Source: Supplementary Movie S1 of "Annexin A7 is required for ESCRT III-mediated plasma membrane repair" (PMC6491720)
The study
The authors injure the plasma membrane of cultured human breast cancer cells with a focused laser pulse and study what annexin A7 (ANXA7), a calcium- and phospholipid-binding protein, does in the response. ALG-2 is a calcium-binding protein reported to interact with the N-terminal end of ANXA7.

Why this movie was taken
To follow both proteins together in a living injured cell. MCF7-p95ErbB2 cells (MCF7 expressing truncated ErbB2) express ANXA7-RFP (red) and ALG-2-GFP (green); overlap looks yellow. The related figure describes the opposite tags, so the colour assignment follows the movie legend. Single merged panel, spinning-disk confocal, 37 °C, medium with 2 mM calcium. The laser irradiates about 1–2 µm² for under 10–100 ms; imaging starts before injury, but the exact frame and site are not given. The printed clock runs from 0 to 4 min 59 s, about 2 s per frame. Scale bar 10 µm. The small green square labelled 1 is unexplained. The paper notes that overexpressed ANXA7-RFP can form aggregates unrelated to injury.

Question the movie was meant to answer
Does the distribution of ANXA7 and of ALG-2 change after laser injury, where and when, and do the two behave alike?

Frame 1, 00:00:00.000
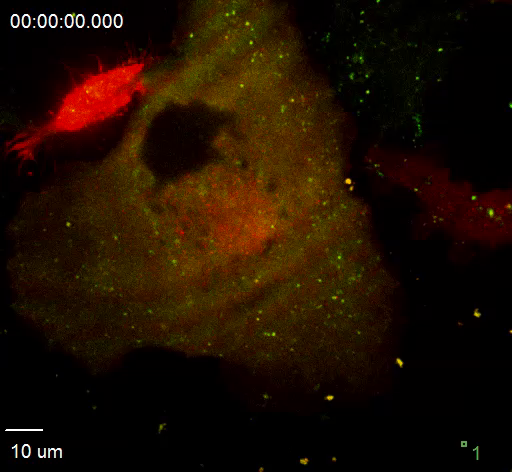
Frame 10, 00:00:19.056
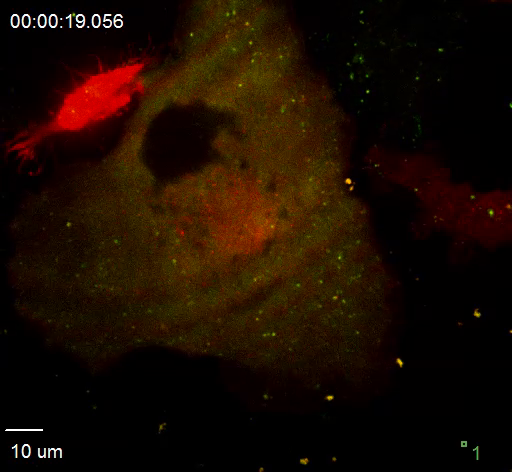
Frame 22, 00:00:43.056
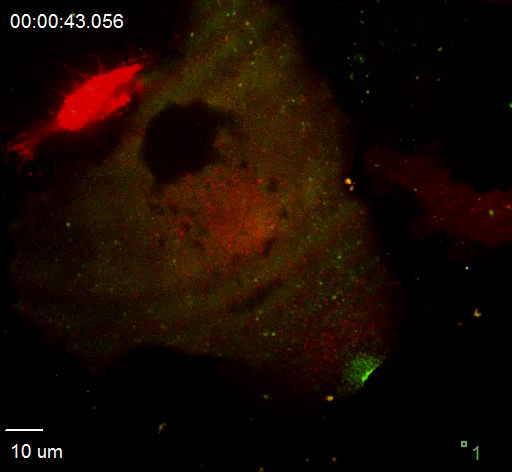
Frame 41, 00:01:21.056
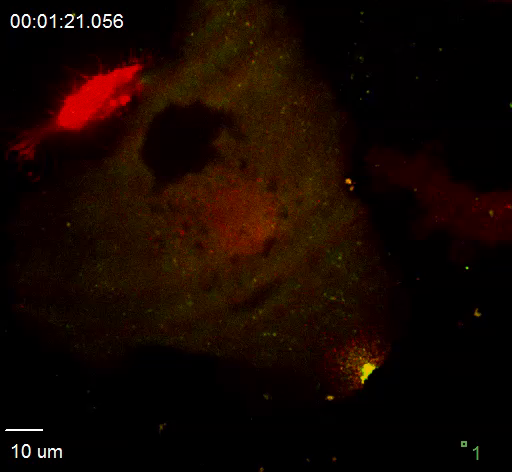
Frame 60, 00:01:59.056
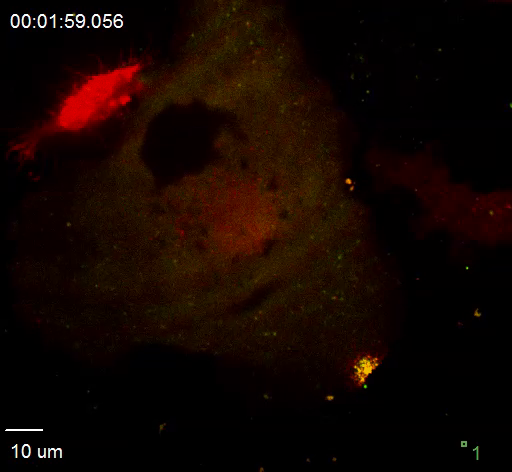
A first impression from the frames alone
ANXA7 enters the ALG-2 cap about 40 s after ALG-2 starts gathering. Seen: ALG-2 gathers at the new edge within about 2 s of injury and forms a compact cap that is still ALG-2-dominated at 59 s. It becomes strongly mixed with ANXA7 by 69-77 s. ANXA7 was already responding elsewhere at 21-25 s, so the delay is not a failure to sense calcium. Inference: ALG-2 or its partners may prepare a site that captures ANXA7, or ANXA7 may be delivered as its puncta zone contracts inward. The assignment depends on the movie legend's tags.

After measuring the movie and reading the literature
One repair protein reaches wound before its partner
In this one wounded cell, the green-tagged repair protein gathers at the injured edge almost at once, while the red-tagged partner first lights up as dots all over the cell and then closes in on the wound about 20-25 seconds behind it; this order appears in only two of the four cell movies, and the paper contradicts itself about which protein is green in this cell.

A wounded cell draws calcium-binding repair proteins to the hole. This movie asks whether two of them, ANXA7 and ALG-2, arrive together. The test that would settle the claim, the same assay with swapped tags, cannot be run here, and the replication that could be run was mixed: green leads in Movie S5, but in Movie S4 red is level or about 10 s ahead, and Movie S3 cannot be scored. So the order holds in 2 of 4 movies and is not a rule.

In this one cell it is clear. The green protein brightens at the injured edge in the first frame after injury (21 s) and peaks at 63 s. Red enters the same spot mainly between 60 and 83 s. At half-rise the delay is 23 s, or 19 s after bleach correction, and 19-31 s across seven region choices. The stated 40 s fits only first green to steep red entry. Two results weaken it: a faint red rim is present from 29 s, which may be real or bleed-through, and the order of the peaks in the core is lost after bleach correction.

The red protein is not slow to sense calcium. Its puncta rise from 198 to 823 between 19 and 25 s, then fade. A red halo then shrinks inward, peaking at 49 s at 13 um and 83 s at 5-6 um. From 53 to 81 s the summed red excess rises only 14% while it shifts from the outer ring inward. That much is seen. That red concentrates because calcium recedes is inference; no calcium was imaged. Nothing shows ALG-2 preparing a docking site.

The main weakness is identity. The legend says ANXA7-RFP and ALG-2-GFP, yet Fig. 2a and Supplementary Fig. 2a show what appears to be this very cell with the opposite tags. If the figure is right, ANXA7 came first, as the paper's model expects and as the nearest later study describes (PMC13374510). Movie S5 and the paper's separate peak times (ALG-2 about 40 s, ANXA7 80-120 s) favour the legend. I put the legend at about 60-65%.

The paper mentions no delay, and its averaged plots show both curves rising together. Even with the legend right, this cell keeps untagged ANXA7 that could carry early ALG-2 unseen. Staggered arrival of repair proteins is known; ALG-2 before ANXA7 in one cell I did not find in print. The first test is swapped tags in ANXA7-knockout cells with a calcium reporter.

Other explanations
1. Tags swapped (about 35-40%): Fig. 2a and Suppl. Fig. 2a show what looks by eye like this same cell, labelled ANXA7-GFP and ALG-2-RFP. Then ANXA7 comes first and ALG-2 later, as the paper's model says and as PMC13374510 describes. Also for: no bright inert red aggregates in this cell, unlike Movies S3-S5; Movie S4, with agreed tags, does not show ALG-2 first. Against: movie legend, Fig. 2b colour key, Movie S5 order.
2. ALG-2 prepares a capture site for ANXA7 (about 10%, within the legend reading). For: ALG-2 can bind acidic membrane directly in calcium (PMC10907313). Against: the red wave accounts for the delay; the source paper's purified ALG-2 needed ANXA7 to bind membrane; ANXA7 reaches damaged lysosomes without ALG-2 (PMC10860759).
3. Unseen endogenous ANXA7 carries the early ALG-2 while the tagged pool comes later (possible, untested): this cell is not a knockout. Movie S4, a knockout with no lag, is compatible with this; Movie S5, a knockout with a lag, is not.
4. Artefact of display, bleaching, saturation or bleed-through (<5% for the order of the rise): rise lag survives bleach correction and ROI choice. The raw peak order alone does not survive bleach correction in the core. Bleed-through only makes red seem earlier.

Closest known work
Nearest: PMC6491720 (source, opened): same assay; co-accumulation, and ANXA7 slower than ANXA1/A5; its model has ANXA7 position ALG-2; no ALG-2 to ANXA7 delay stated.
PMC13374510 (opened, passages): laser injury; ANXA7-mCh and ANXA11-mCh immediate, ANXA11 first broad then focused to a point (the pattern of red here); ALG-2 progressive, peaking just before CHMP2B. Not imaged together in one cell; order opposite to the legend reading, agreeing with swapped tags.
PMC10907313 (opened, passages): ALG-2 binds acidic membranes directly in calcium; no ANXA7 order. PMC9436306 (abstract only): same principle with ESCRT reconstitution.
PMC13486606 (opened, passages): sorcin-ANXA11 repair; notes direct ALG-2 binding; no such lag in passages read.
PMC10860759 (opened, passages): ANXA7 goes to damaged lysosomes without ALG-2; different membrane.
Left as new, if the legend is right: a same-cell measurement of ALG-2 ahead of ANXA7 at the wound, with ANXA7 converging from a cell-wide response. n = 1 here, 2 of 4 movies for the order.

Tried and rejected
First mask was off the cap (11 px); replaced by a 192-px core. Bleach-corrected late peaks are unreliable because far-cell green nears the black level; they remove the core peak order and are reported as such. Normalised curves at large radius in a check were meaningless (near-zero maxima). Movie S3 rejected for saturation and movement, though its numbers do not favour the lag. Whole-file normalisation in Movie S5 inflated red half-time through later shape changes, so windows ending at frames 121 and 201 were used. Settling tags by aggregates: suggestive only. Identity of the Fig. 2a cell was judged by eye, not registered. No open text of the 2014 ALG-2 laser-injury paper cited by these authors was found; not used.

